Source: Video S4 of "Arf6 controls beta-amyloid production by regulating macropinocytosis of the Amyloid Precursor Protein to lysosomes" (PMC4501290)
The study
The authors label Amyloid Precursor Protein (APP) at the surface of cultured neuronal cells and follow where it goes by confocal microscopy, testing the role of small GTPases such as Arf6 in its trafficking.

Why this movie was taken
It is the live-cell test of an Arf6 mutant, complementing experiments on fixed cells. A living SN56 cell (mouse septal neuron x neuroblastoma hybrid) was transfected with HA-tagged APP-CFP (CFP not shown), LAMP1-RFP (red, marks lysosomes) and dominant-negative Arf6-T27N (not shown). APP at the cell surface was labelled on ice for 30 min with Alexa Fluor 647 anti-HA antibody (green), then the cell was moved to a 37 °C stage. The caption says co-localised red and green pixels are overlaid in white; in the two frames checked, overlap looks yellow instead. Single panel, confocal imaging, frames about every 30 s by the caption; the printed clock runs from 0:00 to about 55 min. Scale bar 5 µm.

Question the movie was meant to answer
In a cell expressing dominant-negative Arf6, what happens over time to APP labelled at the surface, and how does it relate to the lysosomes?

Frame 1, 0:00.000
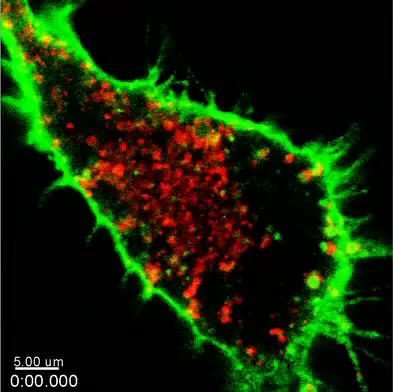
This SN56 cell is about to reveal whether surface APP can still reach lysosomes when Arf6 is disabled. APP is a transmembrane protein that cells normally take up from the surface, largely by clathrin-mediated endocytosis, and then sort toward recycling, the Golgi or lysosomes; in endosomes and lysosomes it can be cleaved to amyloid-β. Arf6 is a small GTPase that, in other cells, controls cortical actin, membrane recycling and clathrin-independent uptake, including macropinocytosis. The T27N mutant is defective in GTP binding and blocks Arf6 activation. Because antibody was bound on ice, the labelled pool should start at the surface, so APP signal inside reports uptake.

Now most labelled APP is still on the plasma membrane, forming a continuous rim and coating the filopodia and the process. LAMP1 lysosomes crowd the cell body beside a large lysosome-poor region, probably the nucleus. Most carry little APP, but the separation is not complete: some APP puncta lie inside, and several LAMP1 compartments near the membrane already contain APP, one of them filled with it and partly rimmed by LAMP1. Some uptake probably occurred during warming before imaging, although lysosomes touching the rim may overlap it only optically. Later frames must therefore be judged against this starting level.

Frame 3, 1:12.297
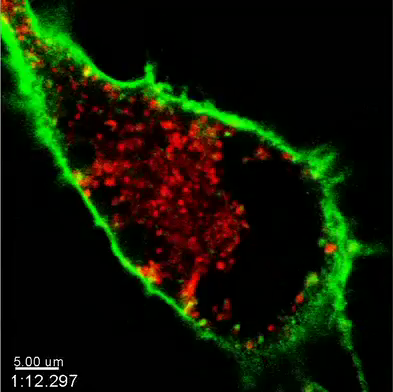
Surface APP has not moved inward in bulk during this first minute. The plasma membrane still holds nearly all of it, and the LAMP1 lysosomes of the cell body gain no visible APP; if anything, fewer interior APP puncta show than at the start. That drop is weak evidence of APP leaving or being degraded, because many filopodia fade and the lysosomes lying over the nuclear region vanish in the same interval, leaving a clean oval. The optical section has probably risen away from the substrate, though some filopodia may also have retracted. The oval now fits the nucleus better, with lysosomes fringing it.

The APP-filled compartment near the membrane persists but looks smaller and dimmer, which could be a different slice through it. A few small APP puncta now sit just inside the membrane beside the nucleus. They may be new endosomes or older ones brought into focus, so they do not yet establish uptake, and a minute is too short to judge an Arf6 block.

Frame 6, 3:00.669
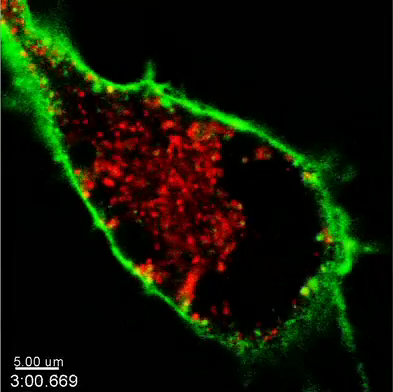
Small amounts of APP now appear to be entering just beneath the plasma membrane, but the lysosomes deep in the cell body still receive almost none. Beside the nucleus, the APP-filled, LAMP1-rimmed compartment seen at 0:00 is still present. From 1:48 a second, smaller APP body lies against its inner side, and both are bright by 2:24. This pair is therefore not simply new uptake: one member was already loaded when imaging began, and both carry LAMP1, the smaller one more strongly by 3:00. The second body may have moved in or come into focus rather than budded from the membrane.

Where the cell body narrows into the process, APP puncta also line the inner face of the membrane. Some overlap LAMP1 and others sit next to it, and their arrangement changes between frames, so these compartments are mobile. The cell may be feeding APP into early endosomes by clathrin-mediated uptake that persists despite the mutant, although Arf6 contributes to that route too in HeLa cells (PMC4621509). The membrane looks broad and sloping here, so optical overlap could account for part of this. The rim still holds most of the APP, and bulk delivery to lysosomes has not begun.

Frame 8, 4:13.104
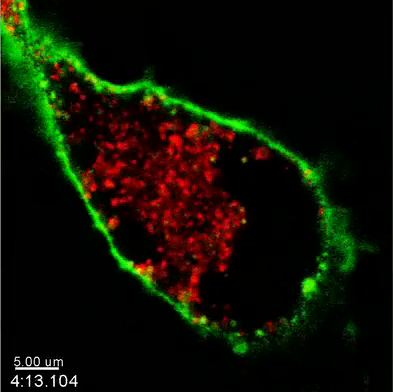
The two APP-carrying bodies beside the nucleus have probably fused. They were separate at 3:00, came into contact by 3:36, and are now one rounded, brighter body about 1.9 µm across, all within some 70 s. Both partners carried LAMP1 and the larger one has held APP since 0:00, so this fits homotypic fusion of late endosomes or of large LAMP1-bearing, APP-filled compartments better than fusion of early endosomes. In other cells such fusion is driven by Rab GTPases, tethers and SNAREs. Two tethered bodies stacked in depth would look similar. APP dominates the merged body, with a fainter LAMP1 signal spread through it, so it does not look like one of the APP-poor lysosomes of the central cluster.

More small APP puncta line the membrane around the nuclear end, but the sheet of membrane and the thin extension there fade too. A further focus shift or edge retraction may therefore be exposing existing endosomes. The central lysosomes remain nearly APP-free, apart from a few small dots at their nuclear edge that persist. Some APP enters and endosomes mature, but transfer to most lysosomes is still absent.

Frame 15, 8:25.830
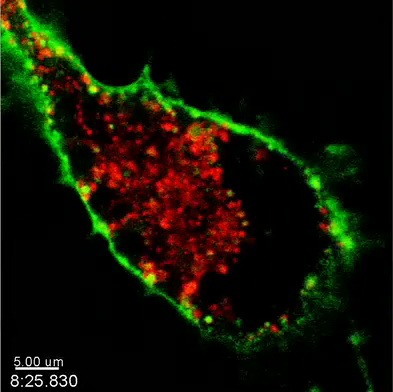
Some APP is now reaching LAMP1 compartments, mostly just beneath the membrane, while the dense central lysosomes remain largely APP-free. Overlap has strengthened in clusters along both flanks and into the process, with some compartments now strongly positive for both. These are probably late endosomes or peripheral lysosomes receiving APP from early endosomes, although the nearby bright membrane still inflates the overlap.

Better evidence for APP inside a LAMP1 compartment lies away from the rim. A large compartment on the upper edge of the lysosome cluster shows dim APP surrounded by LAMP1. It already held APP in the first minutes, nearly loses it from view at 4:49, then shows it again from 5:25 and is brighter at 8:25, with far more APP than the lysosomes around it. It is therefore a persistent APP-containing compartment rather than a new delivery, though an endosome ringed by lysosomes would look similar. A small APP punctum also persists in the cytoplasm from 7:13.

The merged body beside the nucleus stays whole until 7:13, supporting fusion, then shrinks and dims. Sorting or drift out of focus could explain this. Arf6-T27N therefore does not abolish uptake, but without a control cell, slowing cannot be judged. The rim still holds most APP.

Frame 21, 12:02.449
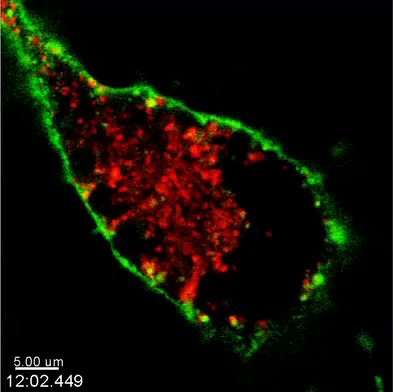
Uptake continues as a trickle: after 12 minutes the plasma membrane still holds most of the APP, and the dense central lysosomes remain largely APP-free apart from scattered dots. The clearest exchange is still peripheral. Near the narrow end of the nucleus, an APP punctum about 0.8 µm across that persists throughout now lies against and partly overlaps LAMP1, and a neighbouring compartment carries both. This could be docking, kiss-and-run or maturation, which the resolution cannot separate. Under the upper membrane, a bright compartment carrying both labels appears from 11:26, pressed against a LAMP1 neighbour.

On the lower flank, double-positive compartments now sit slightly inside the rim, which makes pure membrane overlap a poorer explanation there. Delivery is not steadily increasing, however: fewer double-positive puncta line the flank near the process. The large upper compartment that held APP at 8:25 is dimmer but still contains several times more than the lysosomes around it, so its APP is retained.

The spike on the upper edge shortens from about 10:14 and disappears as the membrane flattens. It probably retracted, but fading of other extensions suggests that focus drift may contribute.

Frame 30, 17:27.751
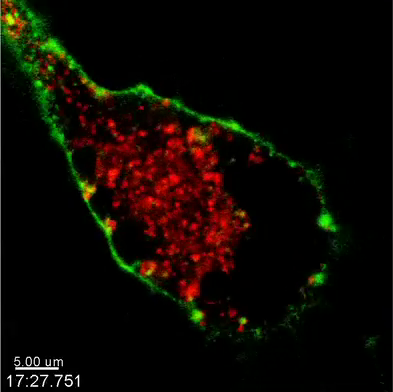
A few LAMP1 compartments now hold APP persistently, but most central lysosomes still receive almost none, so transfer remains selective and slow. Near the narrow end of the nucleus, the long-lived APP endosome moves onto the flank beside the lysosome cluster and by 12:38 swells from about 0.8 to 1.4 µm while its LAMP1 signal rises. It then stays large and bright to 17:27. This fits fusion with an APP-rich, LAMP1-bearing neighbour, though two bodies pressed together would look alike.

The large compartment on the cluster's upper edge still keeps APP within or against its LAMP1 signal and brightens from 14:27. It sits away from the rim, so membrane overlap explains it poorly. On the lower flank, a LAMP1 compartment against the membrane becomes richer in APP by 14:27 and stays so through 16:51, probably by fusing or docking with incoming endosomes. Nearby, the LAMP1 strand crossing between two of the dark, unlabelled spaces, possibly vacuoles, breaks up, leaving a lysosome at the membrane.

Not every change is inward: the double-positive punctum under the upper membrane meets the rim by 13:14, then is lost, through movement, fusion or defocus. The rim still holds the largest share of APP, but its smooth stretches have fallen to roughly half their starting signal.

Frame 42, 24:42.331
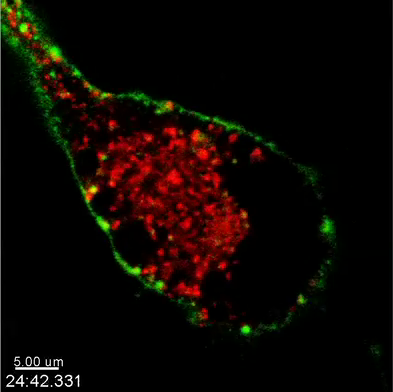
APP is still leaving the smooth plasma membrane, as it has since the first minutes, and the rim is now down to roughly a quarter to a third of its starting signal. The label mostly gathers in endosomes just beneath the membrane and reaches few central lysosomes. Bright APP puncta appear along the lower flank from about 21:05. Uptake probably explains part of the rim's loss, but bleaching, focus drift or shedding of the labelled APP ectodomain by α-secretase could add to it.

Under the upper membrane, an APP punctum appears by 21:41, moves toward a LAMP1 compartment carrying some APP, touches it by 22:53 and stays against it to 24:42. This looks like an endosome docking with a late endosome or lysosome; fusion is not resolved. Between the two smaller dark spaces on the lower flank, APP has concentrated from 21:05 at the inner side of its LAMP1 partner, so full mixing has not occurred. At the narrow end of the nucleus, another APP endosome, about 0.9 µm across, stays bright from 18:04 with only partial LAMP1 overlap. An APP endosome can thus stay there for more than six minutes without filling a lysosome.

An APP punctum at the edge of the lysosome cluster from 23:29, and a few scattered dots, suggest limited inward delivery. The large upper compartment keeps some APP, supporting persistent association.

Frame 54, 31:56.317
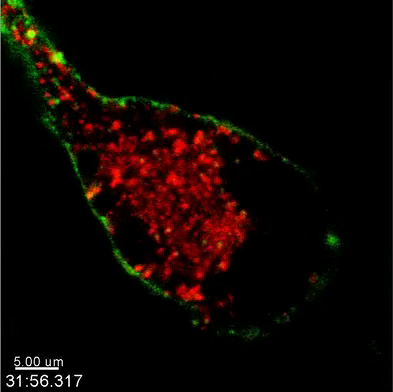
One APP endosome now appears to empty into a LAMP1 compartment. Under the upper membrane, the docked punctum and its LAMP1 partner become a single double-positive body by 25:54. Its APP is strongest near 26:30, then falls by about 60% by 28:19 and stays lower, while its LAMP1 stays steady. That order fits fusion followed by rapid clearance, by degradation or by export of APP. Simple loss of focus should have dimmed both labels, although the thinning rim beside it may inflate the early APP signal.

Elsewhere the contacts are less complete, and the dense central lysosomes gain only scattered dots. Between the two smaller dark spaces on the lower flank, APP that sat on the inner side of its LAMP1 partner spreads through it by 27:06, gathers again at 28:19, then is dim and diffuse to 31:56. This could be fusion or rotation of docked organelles. Beside the larger dark space, a lysosome reaches an APP patch at the rim by 28:19 and the contact becomes double-positive. In the process, the two brightest APP puncta also gain LAMP1 overlap.

The other puncta on the lower flank fade, the rim thins, especially around the nucleus, and the large upper compartment loses most of its APP. The central lysosomes do not brighten to match. Degradation, ectodomain shedding or recycling might contribute, but bleaching and focus drift could also dim the label.

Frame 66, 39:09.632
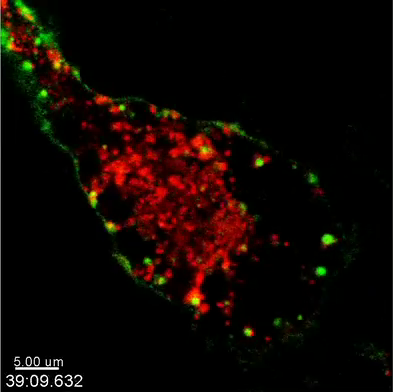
A substantial share of the labelled APP is now in discrete endosomes beneath the membrane and around the nucleus, and several are paired with LAMP1 compartments, while most central lysosomes still hold little. These endosomes did not form in one burst: many come into view together between 33:08 and 34:20, along with a patch of thin cell edge, so the focal plane probably shifted and exposed existing ones. The losses reported at 31:56 were therefore partly focal, since the large upper compartment again contains APP, which is concentrated in one spot by 36:44.

Their persistence to 39:09 is more informative. Beside the nucleus, two bright APP endosomes remain largely LAMP1-poor, whereas one near its upper edge stays against LAMP1, consistent with docking or incomplete fusion. At the lower tip of the lysosome cluster, a strongly LAMP1-positive compartment carries bright APP from 34:20. The APP lies on its edge, spreads through it and is a compact spot inside its outline by 38:33. This is the clearest sustained case of APP within a lysosome so far. On the lower flank, double-positive contacts also endure. The rim is thinner and broken, so uptake has probably continued despite Arf6-T27N, with transfer to lysosomes selective, though bleaching may contribute to the dimming.

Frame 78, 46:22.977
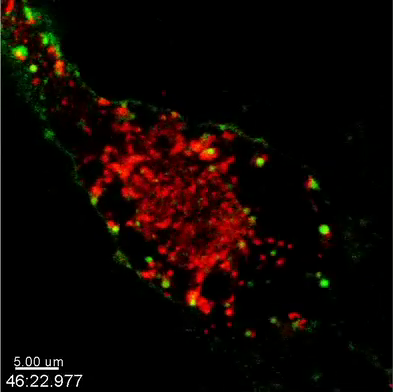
Most visible APP delivery has stalled at the docking stage: APP endosomes persist and touch LAMP1 compartments, but there is still no sustained filling of the central cluster as a whole. The exceptions are the large upper compartment and the LAMP1 compartment at the lower tip of the cluster, which keeps a compact, bright APP spot throughout. The brighter endosome beside the nucleus stays APP-rich, with a LAMP1 body repeatedly against its edge rather than mixed into it. Nearer the nucleus's upper edge, an APP endosome that began slightly apart from LAMP1 now lies against it, probably docked. On the lower flank, the two long-lived double-positive contacts still show APP and LAMP1 side by side, and by 46:22 both look more clearly segregated, with the centres of the two labels about 0.7 and 1.2 µm apart. This favours incomplete mixing or repeated contacts over complete fusion at these two sites.

Several APP signals, including the large upper compartment and the second nuclear endosome, dim at 40:22, fluctuate, and brighten together by 45:47, when small lysosomes also appear over the nuclear region. Focus probably shifted again, so this is not fresh delivery. The rim is fragmentary around the nucleus, while the process still holds much APP.

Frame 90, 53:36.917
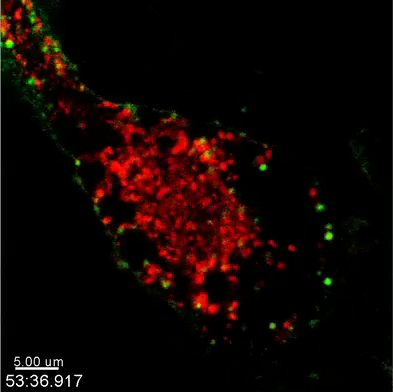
APP endosomes are now separating from lysosomes they had touched, so many of these contacts are reversible rather than completed deliveries. On the lower flank, APP at the contact beside the larger dark space moves inward from 46:59 while its LAMP1 partner stays near the membrane; by 49:23 they are about 2 µm apart. At the neighbouring contact, between the two smaller dark spaces, the bright APP spot also draws away from the main LAMP1 body, to nearly 2 µm by 52:24. Neither contact therefore ended in lasting fusion. Beside the nucleus's upper edge, another APP endosome parts from LAMP1, ending almost 2 µm away. The brighter endosome below it loses its LAMP1 neighbour and shrinks, while a small APP punctum comes up against it from 50:35.

The compartment at the lower tip of the cluster loses about half its APP by 48:11 while its LAMP1 holds, so clearance is possible, though the focus may also have shifted. The rim over the nucleus fades to fragments and the process membrane dims, yet central lysosomes still gain only scattered dots. Continued uptake, shedding, bleaching or focus drift could all contribute. After nearly 54 minutes, APP enters endosomes despite Arf6-T27N but mostly fails to accumulate in lysosomes. That fits a need for Arf6 activity in efficient lysosomal delivery, but only a control cell could establish it; rapid degradation could also hide some delivery.

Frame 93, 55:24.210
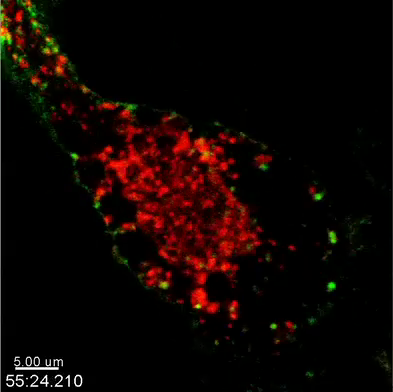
APP endosomes and lysosomes keep making and breaking contact, so the separations described at 53:36 were not final. Beside the nucleus's upper edge, the APP endosome that had drifted almost 2 µm from its LAMP1 partner is back against it by 54:47 and stays there at 55:24, with the two signals still side by side. This fits repeated tethering without completed fusion, although chance encounters of moving organelles could look similar. In the process, a bright APP endosome comes up against LAMP1 compartments at the edge of the field, so its fate cannot be followed.

A few LAMP1 compartments hold APP steadily, including the large upper one and two near the lower flank, so delivery is not abolished. The central lysosomes still gain only scattered dots. The movie therefore ends with APP in endosomes, the process and a fragmentary rim, consistent with impaired lysosomal delivery under Arf6-T27N. Without a control cell, slow transfer and rapid degradation remain hard to separate.

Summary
APP on the plasma membrane is normally internalised into endosomes, then recycled or passed to lysosomes. In this cell, expressing Arf6-T27N, APP left the surface gradually and lysosomal accumulation stayed limited. At 0:00 APP coated a continuous rim and filopodia, though a few LAMP1 compartments already contained it, including the large one at the edge of the lysosome cluster and a LAMP1-rimmed body beside the nucleus, probably from uptake during warming. That body had probably fused with a second LAMP1-bearing one by 4:13. The smooth rim fell steadily, to about half its starting signal by 17:27 and 10–15% by the end. An endosome at the narrow end of the nucleus swelled by 12:38 as if fusing with a LAMP1-bearing neighbour. Another merged with a LAMP1 compartment by 25:54, and its APP then faded while LAMP1 held. By 39:09 the somatic rim was broken, and bright, largely LAMP1-poor APP endosomes lay beside the nucleus. Several touched lysosomes, but some contacts that had looked like fusion later separated (46:59–53:36), and one contact that had parted re-formed by 54:47. At 55:24 the central lysosomes still carried only scattered APP. Uptake, shedding, recycling, degradation, bleaching and focus drift could all have contributed to the rim's dimming.

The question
The movie answers partly. Labelled APP leaves the somatic membrane gradually and appears in peripheral endosomes, but most never accumulates in lysosomes. The clearest frames are 0:00, with most APP at the surface; 17:27, with a rim still present and sparse overlap; and 39:09 and 55:24, where discrete APP endosomes lie beside or apart from LAMP1 compartments. The share of the brightest APP lying over LAMP1 rises from chance level at 0:00 to about 26% at 17:27 and 35–39% after 39:09, but the overlapping area does not grow. Much of that rise therefore reflects loss of the rim rather than filling of lysosomes. In fixed SN56 cells carrying similarly labelled wild-type APP, without the Arf6 mutant, overlap with LAMP1 peaks within 5–10 min (PMC2868040); no such early peak is seen here. A few double-positive compartments, including the large upper one and one at the cluster's lower tip, show that delivery is not abolished. This is consistent with Arf6 activity being needed for efficient lysosomal delivery. One cell without a matched control cannot prove that, and rapid degradation, bleaching or focus shifts could hide delivery.

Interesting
1. APP endosomes and lysosomes touch side by side, part by up to 2 µm and re-form contacts (28:19–55:24), whereas one pair under the upper membrane merges and then loses its APP within about three minutes (22:53–28:19). Tethering may often fail to reach fusion, or the organelles may meet by chance; where fusion does occur, APP may be cleared quickly. Confidence is moderate for reversible contact, low for mechanism. Fast volumetric or super-resolution imaging with Rab5, Rab7 and HOPS markers, a content-mixing assay and lysosomal protease inhibitors would test this.

2. The process keeps APP membrane signal after the somatic rim fragments (39:09–55:24). Uptake or shedding may be slower there, or APP may move in from the soma. Confidence is low to moderate, because membrane tilt and focus differ. Z-stacks, regional photobleaching recovery and inhibitors of α-secretase or dynamin would help.

3. Unlabelled spaces along the lower flank, separated by LAMP1 strands, are visible from the first minutes and look more conspicuous late. They may be vacuoles, perhaps related to altered membrane traffic, or lipid droplets. Confidence is high that they exclude both labels, low on identity. Fluid-phase dextran, lipid-droplet dyes, electron microscopy and comparison with wild-type Arf6 would distinguish these.

